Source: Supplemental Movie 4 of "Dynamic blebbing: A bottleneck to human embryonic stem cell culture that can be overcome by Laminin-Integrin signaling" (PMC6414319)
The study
The authors film freshly dissociated and replated cells to characterise membrane blebbing in hESC and how it relates to attachment during passaging.

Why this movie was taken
It is part of a baseline comparison of four cell types (human prostate cancer cells, mouse embryonic fibroblasts, mouse embryonic stem cells and hESC). This one should show untreated H9 hESC, separated into single cells with Accutase and replated in a 35 mm dish (probably coated with Matrigel) in mTeSR medium. Single-panel phase contrast in a Nikon BioStation IM; no fluorescent marker. The printed clock runs from 1 s to 10 min 51 s (rounds 1 to 10 of 181), about 72 s per round; the legend states 62 s for hESC. Many video frames are repeats. Scale bar 10 µm.

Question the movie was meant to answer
How do the surface and shape of these cells behave soon after plating, and do the cells attach in this time?

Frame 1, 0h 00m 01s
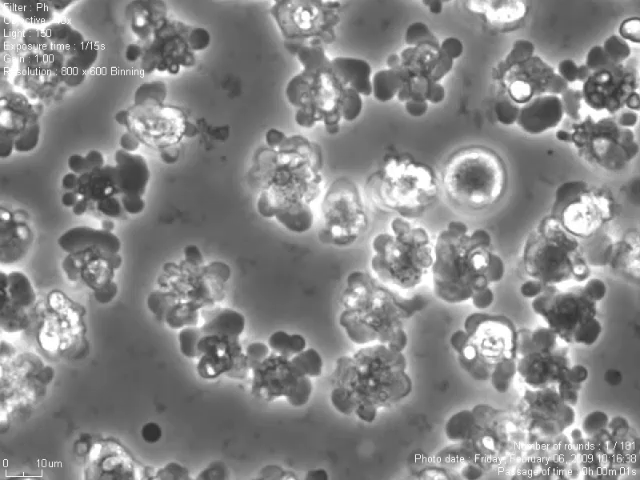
These are probably human embryonic stem cells, just stripped from their epithelial colonies by Accutase and replated as single cells. In a colony, E-cadherin junctions and integrin contacts with the matrix help restrain and anchor the actomyosin cortex. In other work, losing those contacts drives Rho/ROCK-dependent myosin hyperactivation: the cortex squeezes the cytoplasm, the membrane tears away or the cortex ruptures, and cytosol inflates a bleb. A healthy bleb then rebuilds its cortex and retracts; sustained blebbing can precede the death of dissociated hESC. The movie asks whether these cells keep blebbing or settle, adhere through integrins and spread.

One second into the recording, nearly every cell already carries blebs, often several around its whole margin, so blebbing began before filming. The blebs are smooth, rounded and evenly phase-dark, as expected of cytosol largely free of organelles, while granules and vesicles stay in the cell body. Many span about 4–6 µm, and some are broader. One cell remains smooth and spherical, so blebbing is not universal. No cell shows a clear flat lamella, so spreading has not evidently begun. Isolated dark spheres may be shed blebs. A single frame cannot separate cycling blebs from static or apoptotic ones.

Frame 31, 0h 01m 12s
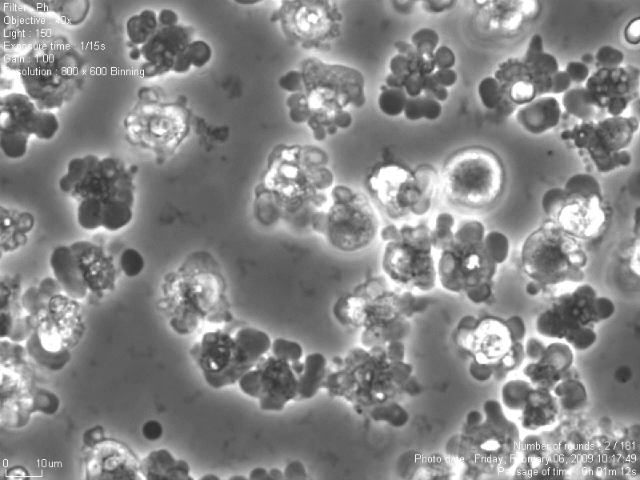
Within 71 s, nearly every blebbing cell has remodelled its surface, so these are mostly active blebs rather than static blisters. The cell with one huge lateral bleb has lost it and now carries a cluster of rounded lobes along its lower margin. A neighbour has lost its broad cap and now has a wide bleb on one flank, with a dark sphere on the other that may be a necked or shed bleb. Probably myosin keeps pressurising the cytoplasm while the cortex fails at new sites and reassembles under older blebs. In other cells, blebs expand in seconds to tens of seconds and retract over a minute or two, so one sampling step could hide much of a cycle.

The smooth spherical cell and the isolated dark sphere near the lower left barely change, suggesting that remodelling depends on each cell's own contractility. Most cell bodies stay roughly in place without lamellae: they have settled, but firm adhesion is not shown. Active blebbing alone does not exclude early apoptosis.

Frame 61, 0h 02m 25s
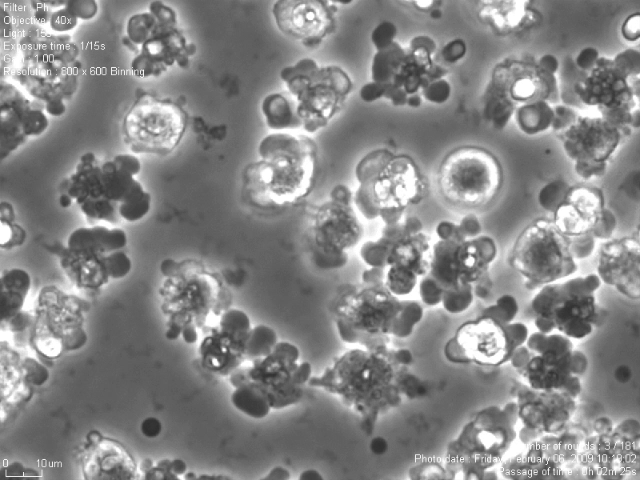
The cells are still cycling blebs, and the cortex now fails at different places: the bright, compact cell at lower right has lost its lower bleb, gained a broad one on its left flank and extended a lobed bleb at the upper right. The left-hand cell that had a wide flank bleb now has a broad cap. Its neighbouring dark sphere no longer stands apart, and a bleb joins the cell at that spot, so the sphere may have been a necked bleb, although at this sampling a new bleb could have taken its place. Persistent turnover suggests the cortex can still reassemble, probably under continuing myosin tension.

Cells now differ more. The upper-left bright cell has a smoother margin, perhaps a pause in blebbing. A formerly rounded cell at right has become angular, a lower-central cell has tapered processes, and the left-hand cell puts out a thin process toward the field edge; these could be early adhesion points, or membrane drawn out by shrinking blebs. No broad lamella confirms spreading. The smooth spherical cell remains quiet.

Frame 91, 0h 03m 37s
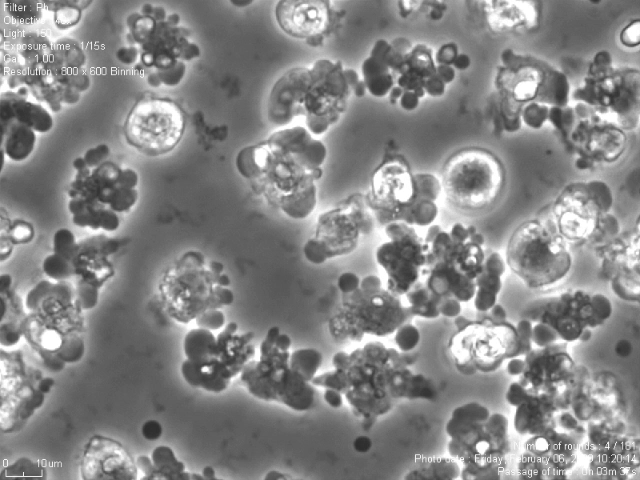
Blebbing continues without settling, and the cortex keeps failing at new sites. The bright-bodied cell beside the smooth sphere has lost its broad left bleb and now bulges on the opposite flank; the left-hand cell has replaced its cap with rounded blebs on one side. Probably the cortex reassembles and pulls in older blebs while myosin pressure inflates membrane where its attachment is weaker, though 72 s sampling misses the intermediate steps.

The angular cell at right has rounded up, with an organelle-poor crescent bulging beside its granular interior, so its corners were probably not lasting adhesions. The lower-central cell keeps tapered processes, which could still be tethers, but no cell has a clear lamella. The upper-left bright cell is now nearly spherical and almost bleb-free, extending its lull. Two isolated dark spheres have drifted while nearby cells stayed in place, consistent with free fragments or shed blebs.

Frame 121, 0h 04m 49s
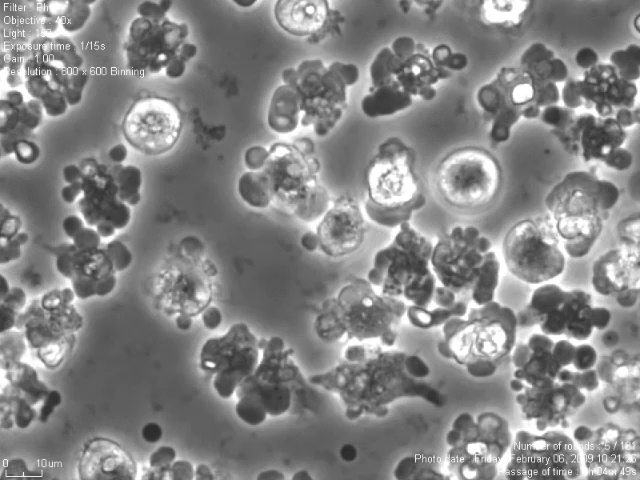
The cells are still blebbing about five minutes into filming, and one now shows how widely the membrane can lift. In the bright, compact cell at lower right, which had only small blebs in the previous sample, organelle-poor cytoplasm now bulges in broad crescents over the top and right side, with a separate lobe below. Probably the membrane detached over a long stretch of cortex, or several blebs merged; the intermediate steps fall between samples. The bright cell beside the smooth sphere has lost its right-hand lobes and gained a broad bleb underneath, so its cortex is still recovering in one place and failing in another.

The lower-central cell is a candidate for early attachment: its body has fewer large blebs, and its opposed tapered ends persist, the right one reaching further. This could mean anchored tips under tension. A second candidate is its blebbing neighbour, the right-hand cell of the lower-left pair, where a thin, faint patch about 7 µm across now lies flat against the dish beside the blebs; it could be a first thin sheet, but is too faint to call spreading. The smooth sphere and the upper-left bright cell stay quiet, so neighbours in the same medium still differ in their blebbing activity.

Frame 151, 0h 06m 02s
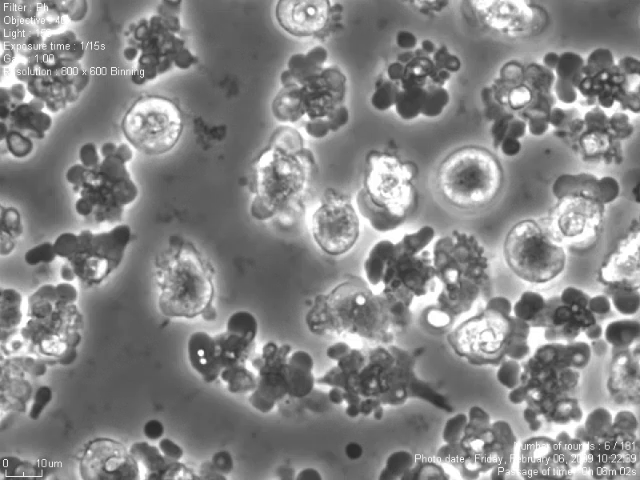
The cells are still cycling blebs, and several now show the recovery half of the cycle. The compact cell at lower right has drawn in most of its broad upper crescent and its lower lobe; a puckered margin remains below, while rounded blebs bulge from its upper right side. Recovery of such a wide lift within about 73 s suggests that a new actin cortex formed under the membrane and myosin contracted it. The cell above it has exchanged large blebs for many knobs of about 2 µm along one edge, perhaps shrinking blebs or small new ones. The granular left-central cell has lost nearly all its rounded blebs, leaving a ruffled outline.

The quiet group is growing: the small central cell and the formerly angular cell at right now have smooth, rounded margins, joining the smooth sphere and the upper-left cell. The lower-central cell gives mixed evidence of settling: blebs again crowd its body and its left taper is less distinct, but its right process persists, narrower and about 2 µm longer, so that tip may be anchored. The thin patch beside its lower-left neighbour is still there, so it is probably part of that cell rather than something drifting by; it is not yet a clear lamella.

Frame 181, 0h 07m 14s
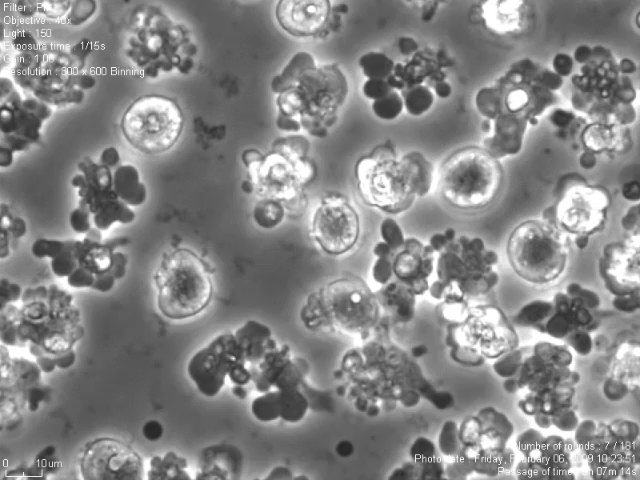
The cells are still running bleb cycles seven minutes in, and recovery is plainest in the bright cell at right that touches the large rounded one. Its lobed cap, about 18 µm wide, has shrunk to a crescent about half that width and the body is now compact and more refractile, probably because a rebuilt actomyosin cortex pulled the membrane in and rounded the cell up. Elsewhere the cortex is failing again: the bright cell beside the smooth sphere has swapped its lower bleb for a broad one facing the sphere. The cell with 2 µm knobs now carries larger rounded blebs, so some knobs may have been young blebs rather than shrinking ones.

Quieting also spreads. The granular left-central cell has become bleb-free, with a clean rim and small tufts on its upper and left margins, and the dome-shaped cell above the lower-central one now holds a smooth, steady outline.

The right-hand cell of the lower-left pair does two things at once: it has inflated two large blebs, and its thin patch has become a darker, straight-edged plate about 8 µm across, the best sign so far of a flat protrusion pressed to the dish. The lower-central cell's right process keeps its reach but ends in a swollen knob, which weakens the idea of a taut anchored tip. A cell at right now has tapered ends.

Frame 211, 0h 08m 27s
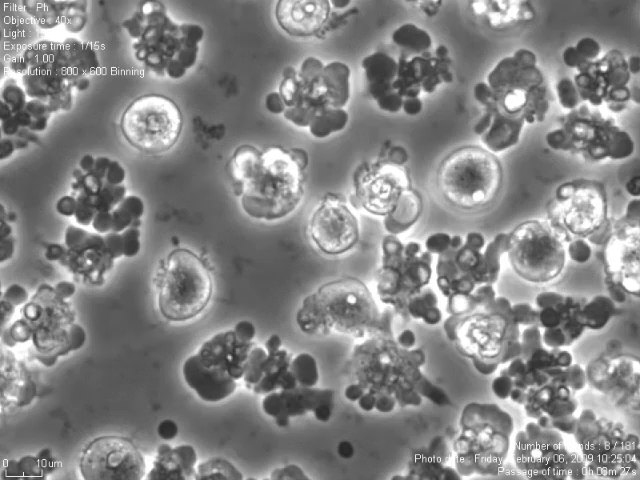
The cells are still cycling blebs past eight minutes, and nearly every active cell has redrawn its margin again while the smooth sphere, the upper-left cell, the granular left-central cell and the other recently quieted cells stay quiet. The bright cell beside the sphere has lost the broad bleb facing it and inflated a rounded one lower down. Its left-hand bright neighbour has replaced separate lobes with a wide crescent underneath, either a long membrane lift or merged blebs. Probably the cortex heals at old sites while myosin-driven pressure finds weak ones elsewhere.

The bright cell touching the large rounded cell has become less refractile, and a 6 µm dark sphere now lies below it where a small bleb projected; whether it is necked or shed is unclear.

Evidence for attachment remains mixed. The right-hand cell has replaced its left taper with rounded blebs, so that point was not lasting, but a thin process still runs out on its other side. The lower-central cell's right process has lost its swollen knob but kept its reach, so an anchored tip is possible again. Its lower-left neighbour's plate is darker and angular, and together with the blebs that overlie it now reaches about 12 µm from the granular body. This looks like a small adherent sheet, though blebs hide part of it and no cell has spread as a whole.

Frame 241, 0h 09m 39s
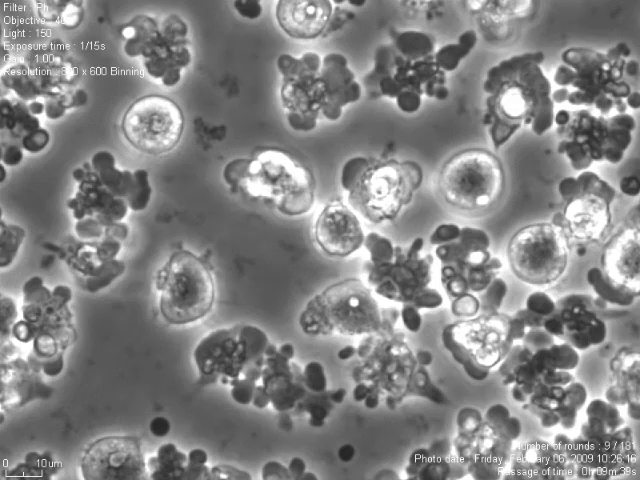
The cells are still cycling blebs close to ten minutes in, with cortical failure and repair moving around each active cell. The bright cell beside the smooth sphere has lost its lower bleb and inflated two along its upper sides, while its left-hand neighbour has exchanged the crescent underneath for bulges at both ends of a more elongated body. The bright cell touching the large rounded one is refractile again but carries a new broad cap, so its earlier compaction was a pause rather than an end to blebbing. The 6 µm sphere below it is gone, leaving a body of about 2 µm in its place; this favours a necked bleb that shrank, although a drifting fragment is possible.

Some processes outlast the blebs around them. The right-hand cell keeps a thin process, about 7 µm of it now in clear view, at the same spot while blebs come and go beside it. The lower-central cell has fewer blebs below, and its right process keeps nearly the same reach on a broader base. Both fit tips anchored to the dish. The lower-left neighbour's flat plate has drawn partly inward and ends in two dark tips, so this local sheet is being remodelled rather than steadily advancing. No cell has spread broadly, and the quiet cells remain quiet.

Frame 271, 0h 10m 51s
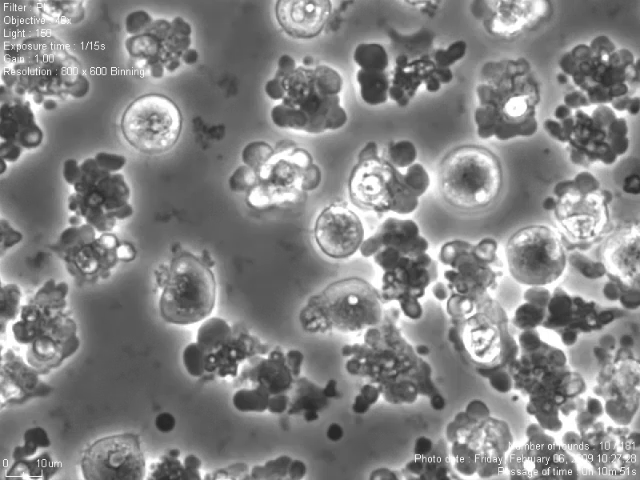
Most cells are still cycling blebs at almost eleven minutes, while the quieted minority stays smooth. The bright cell beside the smooth sphere has drawn in its upper-left bleb and bulges widely on the opposite flank, where organelle-poor cytoplasm ends in rounded lobes beside a compact, granular body. Probably the cortex healed on one side while pressure pushed cytosol through a weak region on the other. Its left-hand neighbour has become rounder and surrounded by separate blebs, suggesting several cortical failures rather than one long lift.

Attachment looks local rather than general. The lower-central cell's right process has shortened by only about 1 µm but ends in a knob again, so an anchored tip remains possible. The right-hand cell's thin process is still at the same spot, partly covered by a bleb, and the left-hand cell again shows its thin process toward the field edge where it lay earlier; such persistence suggests tethers. In contrast, an upper-right cell has lost its pointed tail. The lower-left neighbour's flat plate has pushed out again as dark, branched arms about 16 µm across, while blebs continue on its body. No cell has flattened as a whole; survival cannot be judged this early.

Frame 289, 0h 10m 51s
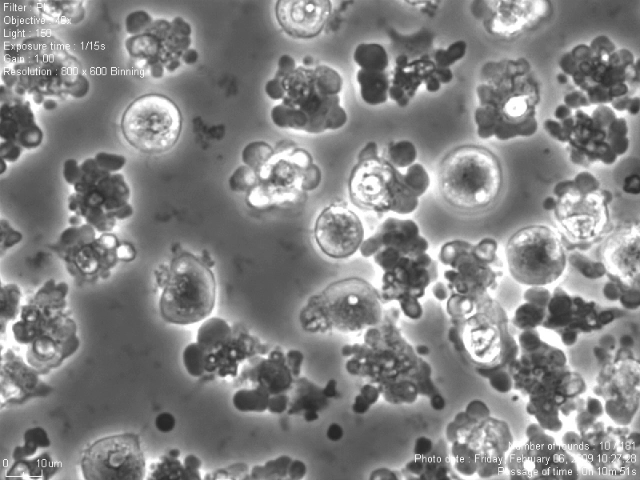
The cells cannot be followed any further here: the clock still reads 10 min 51 s and every bleb and organelle is in the same place, so this is the same exposure repeated. The stillness does not mean that blebbing has stopped or that the cortex has stabilised.

The held image does refine the quiet group. Six rounded or dome-shaped cells wholly in view have mostly smooth, bleb-free margins: the original smooth sphere, the upper-left, small central, granular left-central and large right-hand cells, and the dome above the lower-central one. Low blebbing is therefore not a lone exception by the end. Their cortex may be less contractile or more firmly bound to the membrane; phase contrast cannot tell which, nor confirm that they are viable. Small tufts cling to one side of some, either remnants of retracted blebs or stuck debris. No cell has spread as a whole, but one still bears a small, branched flat protrusion, so the movie ends with blebbing widespread and attachment, at best, local.

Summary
These cells, probably dissociated hESC, behave like a pressurised cytoplasm inside an actomyosin cortex. Where the cortex breaks or releases the membrane, cytosol inflates a bleb; a rebuilt cortex then probably pulls it back. Myosin and actin are not labelled, so this mechanism comes from other work, where retraction takes about 1–2 min (PMC4632591).

Most cells were blebbing at 1 s and had redrawn their margins by 1 min 12 s. Active cells kept exchanging blebs until 10 min 51 s, with some wide lifts largely drawn in within one sampling step. A minority became quiet: the upper-left bright cell was nearly bleb-free by 3 min 37 s, two more (a small central one and the formerly angular right-hand one) by 6 min 02 s, and the granular left-central cell and a dome-shaped neighbour of the lower-central cell by 7 min 14 s. The original smooth sphere never blebbed visibly.

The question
The movie answers the question partly. For surface behaviour it is clear: most cells bleb vigorously and repeatedly around their margins, as comparison of 1 s, 3 min 37 s, 6 min 02 s and 10 min 51 s shows, while several become rounded and smooth. The 72 s sampling is too coarse to time individual blebs.

For attachment, no cell spreads as a whole by 10 min 51 s, whereas cells in the three companion baseline movies form obvious lamellae within 9–18 min. There are local signs of adhesion. One lower-left cell grows a thin flat protrusion from about 4 min 49 s, which becomes dark and angular and is branched, about 16 µm across, at 10 min 51 s, while the same cell keeps blebbing. Thin processes on the lower-central, right-hand and left-hand cells keep their place across several samples. In a longer crop of the lower-left cell (Supplemental Movie 6, whose first ten images match these), the flat protrusion does not last and blebbing continues, so early contact did not lead to stable spreading. Cell identity remains likely rather than certain.

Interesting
1. Quieting looks one-way: none of the cells that became smooth visibly resumed large blebs, and the dome-shaped cell stays smooth through the longer crop. This could be cortical recovery, or energy loss, swelling and death. I am fairly sure of the pattern, unsure of its meaning. Test: longer tracking with a myosin reporter, a viability dye and volume measurement.

2. Some quiet cells keep small tufts on one side, including the granular left-central cell and the dome-shaped cell at 9 min 39 s and 10 min 51 s; on a smooth cell cut by the top edge the tuft changes shape between samples. Retracted membrane may gather at one pole, although debris is possible. Confidence is low to moderate. Test: membrane, F-actin and ezrin labelling.

3. A few bleb-like spheres are pale and ringed instead of dark, as beside the right-central cells at 9 min 39 s. They may hold diluted cytosol, through leakage or water entry, or be vacuoles; focus could also contribute. Confidence is low. Test: quantitative phase imaging with a cytosolic dye and an impermeant dye.

